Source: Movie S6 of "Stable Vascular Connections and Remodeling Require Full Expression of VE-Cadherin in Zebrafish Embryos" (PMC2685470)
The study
VE-cadherin is an adhesion protein of the junctions between endothelial cells, the cells lining blood vessels. The authors inject zebrafish embryos at the 1- to 4-cell stage with different doses of splice-blocking morpholinos against VE-cadherin, and examine the heart, blood and vessels of the living embryos.

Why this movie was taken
It belongs to a set of recordings of heart and trunk in control, low-dose and high-dose embryos at 30 hours postfertilization. This one shows the trunk of a high-dose embryo (16 ng morpholino according to the text; which of the two morpholinos is not stated). Single panel, lateral view, anterior to the left. Transmitted-light video from a stereomicroscope with a colour camera; there is no fluorescent marker. The embryo is anaesthetised and mounted in methylcellulose. In the matching control movie, the paper names the upper trunk vessel the dorsal aorta and the lower one the posterior cardinal vein. No clock or scale bar is visible in the supplied frames; the frame interval is not stated.

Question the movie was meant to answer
What is the state of blood circulation in the trunk of an embryo given the high morpholino dose?

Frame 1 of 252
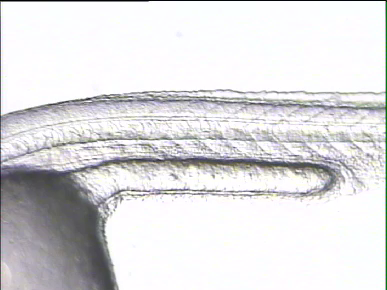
The trunk circulation at 30 hours is a simple loop: the heart pushes blood tailward through the dorsal aorta, and the posterior cardinal vein returns it toward the head. Both vessels run between the notochord and the yolk extension and are lined by endothelial cells, which VE-cadherin helps hold together. In normal embryos at this age, primitive red cells already travel this loop, and their movement makes flow visible without a label. The morpholino blocks splicing of VE-cadherin transcripts, so the movie asks whether blood still moves through the trunk when this adhesion is strongly reduced. Absent flow could reflect a weak or disconnected heart, closed or leaky vessels, or too few circulating cells, and a trunk view alone cannot separate these.

The body axis has formed in good order: the neural tube lies above a notochord of large vacuolated cells, oblique somite boundaries cross the trunk, and the yolk extension is long and slender. The trunk therefore shows no gross failure of patterning. Faint lengthwise lines beneath the notochord probably include vessel walls, but they do not prove open lumens. No packed column of blood cells stands out there, though one still frame cannot tell whether blood is flowing.

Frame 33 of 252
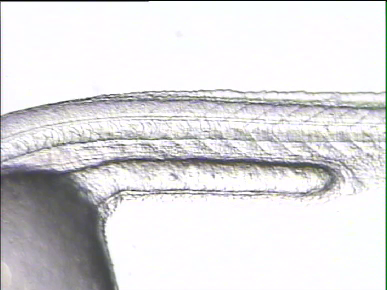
The trunk vessels show no visible blood transport over this interval. The fine grain between the notochord and the yolk extension, where the dorsal aorta and posterior cardinal vein should run, stays the same from frame to frame. A stream of red cells would keep rearranging that texture, even if single cells moved too fast to follow, and in the matching control movie it does so along both vessels, in pulses. Here neither path shows a moving streak or a pulse of blood. Slight tint changes near the front of the yolk extension are no larger than camera flicker and do not show blood arriving.

This weakens the possibility that the first still simply hid a normal circulation. Sparse cells are also an unlikely escape, because in the low-dose companion movie single red cells can be followed along both vessels at the same kind of magnification. Cell-free plasma could still move unseen, and the stillness does not show whether the fault lies in the heart, the vessels or the blood supply.

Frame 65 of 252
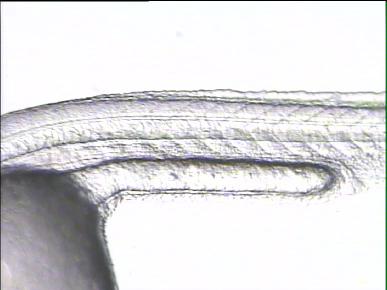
The trunk still carries no visible blood. From beneath the front somites to the end of the yolk extension, the grain where the aorta and cardinal vein should run keeps its arrangement, with no cells stepping forward, rocking back and forth or arriving in a new place. The lack of even a to-and-fro movement suggests that little of the heartbeat's pressure reaches blood cells here, if the heart is beating at all. The tinted tissue between the notochord and the yolk also stays in place, so it gives no sign of blood passing through.

The somites, notochord and yolk extension keep their form and clarity, so the stillness is not part of a visibly dying trunk. This fits other work: zebrafish embryos this small get enough oxygen by diffusion and can develop for days without circulation. The cause remains open, since the heart and its connections lie outside this view.

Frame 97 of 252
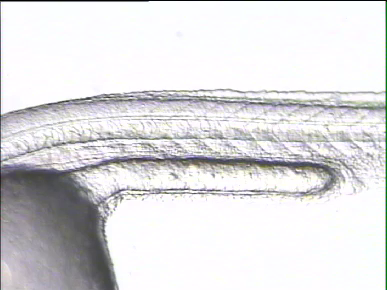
The trunk circulation remains without visible flow, including at its upstream end. Where the body axis passes over the yolk ball, the part of the trunk in view closest to the heart, the tissue beneath the notochord keeps the same lines and grain, with no cells entering or shifting. If blood were getting into the aorta and stopping at a block farther back, cells would probably be rocking or crowding in this front stretch. Their absence makes a purely local block in the rear trunk less likely, and points to a fault nearer the heart, a lumen closed along much of its length, or few cells in the vessels.

No growing pool of blood cells appears beside the vessel path or along the yolk either, so the trunk gives no sign of active bleeding through loosened endothelial junctions. Slow plasma leakage would be invisible here.

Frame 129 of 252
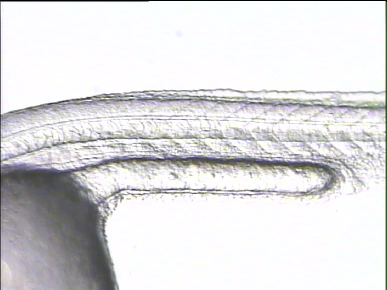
The trunk did not visibly change: no blood cells move along the path of the aorta or cardinal vein, and the tissue beneath the notochord keeps its pattern, including over the yolk ball. About halfway through the recording, flow has not stopped and restarted, and no frame so far contains even a brief twitch of a cell along either vessel path.

This stillness does not mean that the embryo lacks blood cells. In zebrafish, primitive red cells form in the intermediate cell mass, between the notochord and the yolk extension, and do not need flow to form. In other embryos without a working heartbeat, many stay near that site. In a separate VE-cadherin knockdown, red cell mass was the same as in controls at two days (PMC2808391). Some of the unmoving grain here could therefore be stationary blood cells, indistinguishable from surrounding tissue without a label. The evidence is for absent visible transport, and says less about how many cells were made.

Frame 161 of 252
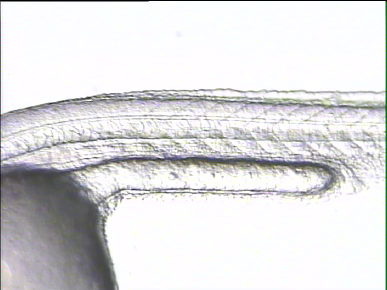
The trunk circulation did not visibly change. No blood cells move toward the tail along the aorta's path or return beneath it along the cardinal vein's, and the tissue between the notochord and the yolk keeps its grain, even over the yolk ball.

The anaesthetic is another possible contributor: it keeps the muscles from twitching, but at working doses it also weakens zebrafish heart contraction, and more of it slows the beat (PMC2291041). The matching control argues against it as the main cause: in that embryo, filmed in the same set, red cells stream tailward in the aorta and headward in the vein. A high-dose embryo could still be more sensitive to the drug. If VE-cadherin loss is responsible, it need not act in the trunk vessels themselves. Endothelial cells also line the heart and the vessels leaving it, so weakened junctions there could probably starve an otherwise formed trunk of flow.

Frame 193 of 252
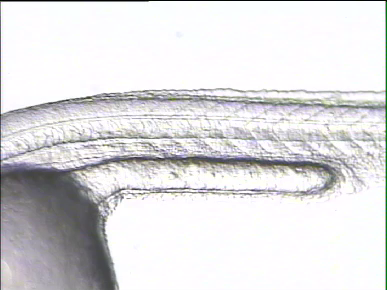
The trunk circulation did not visibly change: no blood cells move along the aorta or return by the cardinal vein, and the tissue between the notochord and the yolk keeps its grain, including where the body axis passes over the yolk ball. With about three quarters of the recording done, a lasting halt in visible transport fits better than a pause between bouts of flow, though the unstated frame interval leaves its true duration unknown.

A silent heart is not the likely cause. In the companion recording of a high-dose embryo, which may or may not be this one, the heart beats regularly, about once every 12 to 13 frames, yet no cells move through the head or front trunk. The beat therefore seems not to drive blood around the loop, because it is too weak, because the path is not open or joined up, or because cells do not enter it. The aorta and vein may still have formed: a separate VE-cadherin knockdown in zebrafish stopped circulation while vessel sprouting looked normal (PMC2808391). Dye injected into the bloodstream could test whether the lumens here are open and connected.

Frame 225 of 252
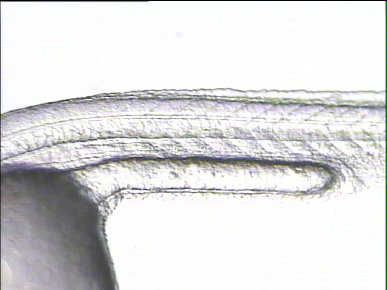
The trunk circulation did not visibly change: no blood cells move, rock or collect along the aorta's or cardinal vein's path, and the tissue beneath the notochord keeps its grain from the yolk ball to the end of the yolk extension. With nearly the whole recording done, visible blood transport is absent throughout.

A remaining alternative is that the embryo is merely late, since zebrafish circulation normally begins at about 24 to 26 hours and high morpholino doses can slow development. The long, slender yolk extension, vacuolated notochord and well-separated somites argue against a severe delay, and control and low-dose embryos filmed at the same age already carry blood, but a lag of a few hours could escape notice in this view. High doses can also have off-target effects. Against this, in a separate study translation-blocking and splice-blocking VE-cadherin morpholinos both left most embryos without circulation at 32 hours, also in embryos lacking p53 (PMC2808391). Rescue with VE-cadherin mRNA that the morpholino cannot block would test specificity further.

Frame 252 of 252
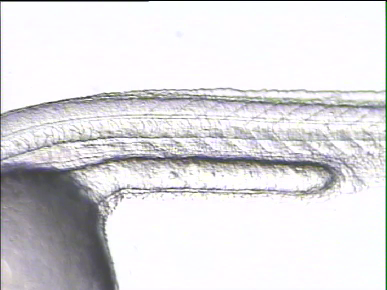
The trunk circulation ends the recording as it began, with no visible blood transport: no cells move along the aorta's or cardinal vein's path, and the tissue between the notochord and the yolk keeps its grain. The answer from this view is that the high-dose embryo lacks detectable trunk flow while its somites, notochord and yolk extension remain well formed. The companion movies fit a graded effect: the control trunk carries dense streams, the low-dose trunk carries scattered single cells, and this one carries none.

Two routes from VE-cadherin loss to this halt are known from other work. In mice lacking the protein, early vessels assemble but the endothelium soon collapses (PMC2808391), so a broken loop is possible. In the separate zebrafish knockdown, the trunk vessels looked intact, and the damage was in the heart, where the inner endothelial lining pulled away from the muscle and had poor junctions (PMC2808391). Which one applies here is a guess, because no junction or lumen is visible. The earlier inferences from the absence of rocking cells also hold only if blood cells are inside the vessels.

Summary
In a 30-hour zebrafish embryo, the heart drives blood tailward through the dorsal aorta, and the posterior cardinal vein returns it beneath. Endothelial cells line this loop, and VE-cadherin helps join them. Moving primitive red cells normally make the flow visible without a label.

In this high-dose embryo, the trunk shows no visible blood transport in any of the 252 frames. The grain between the notochord and the yolk extension keeps its arrangement, apart from a very slight drift shared by the whole trunk. No cells stream, rock, arrive or pool along the vessel paths. The companion movies show what was missing: the control trunk carries dense, pulsing, opposed streams in two vessels, and the low-dose trunk carries scattered single cells. Meanwhile, the neural tube, vacuolated notochord, somites and slender yolk extension stay intact. The system therefore looks like a patterned trunk without detectable circulation, which fits other work showing that embryos this small can live on diffused oxygen (PMC2291041). The duration in seconds is unknown, but at the heart rates seen in the companion movies the recording would span roughly 17 to 20 beats, if all share one frame interval.

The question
The high-dose embryo has no detectable blood circulation in its trunk. The movie answers this clearly for blood-cell transport in this one embryo: the unchanged tissue beneath the notochord through every frame, including over the yolk ball, is the evidence, and even sparse single cells like those in the low-dose embryo should have been seen. It answers only partly for circulation in the strict sense, since cell-free plasma could move unseen.

It does not show why flow is absent. A stopped heart is unlikely, because in the companion high-dose recording the heart beats regularly without moving blood through the head or front trunk, though it may not be the same embryo. A beat too weak to pump, a loop that is closed or not joined up, and cells that never enter the vessels remain possible. A separate zebrafish knockdown found intact trunk vessels, normal red cell mass and a defective heart lining (PMC2808391), which favours a weak pump without excluding the others. Anaesthetic alone is unlikely, given the flowing control. A short developmental delay or off-target effects cannot be excluded from one embryo.

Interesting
First, faint lengthwise lines run beneath the notochord near the yolk ball. They could be walls of unperfused vessels, or the pronephric duct, which runs alongside them. My confidence in either is low. An endothelial reporter line with injected fluorescent dextran would show whether vessels and open lumens exist.

Second, no blood pool or packed column of cells appears in the trunk. This suggests that large bleeds or trapped cells are not the main fault here, with moderate confidence, because stationary cells could blend into the tissue. A red-cell reporter such as gata1, or haemoglobin staining, would locate the blood.

Third, the skin outline beneath the yolk extension looks rough and granular throughout. The control and low-dose embryos show some of the same roughness, more mildly, so ordinary developing fin fold or adhering material may explain part of it. Rounded cells from morpholino toxicity are possible, with very low confidence. Acridine orange staining, with a mismatch-morpholino control and p53 knockdown, would test for cell death and its cause.

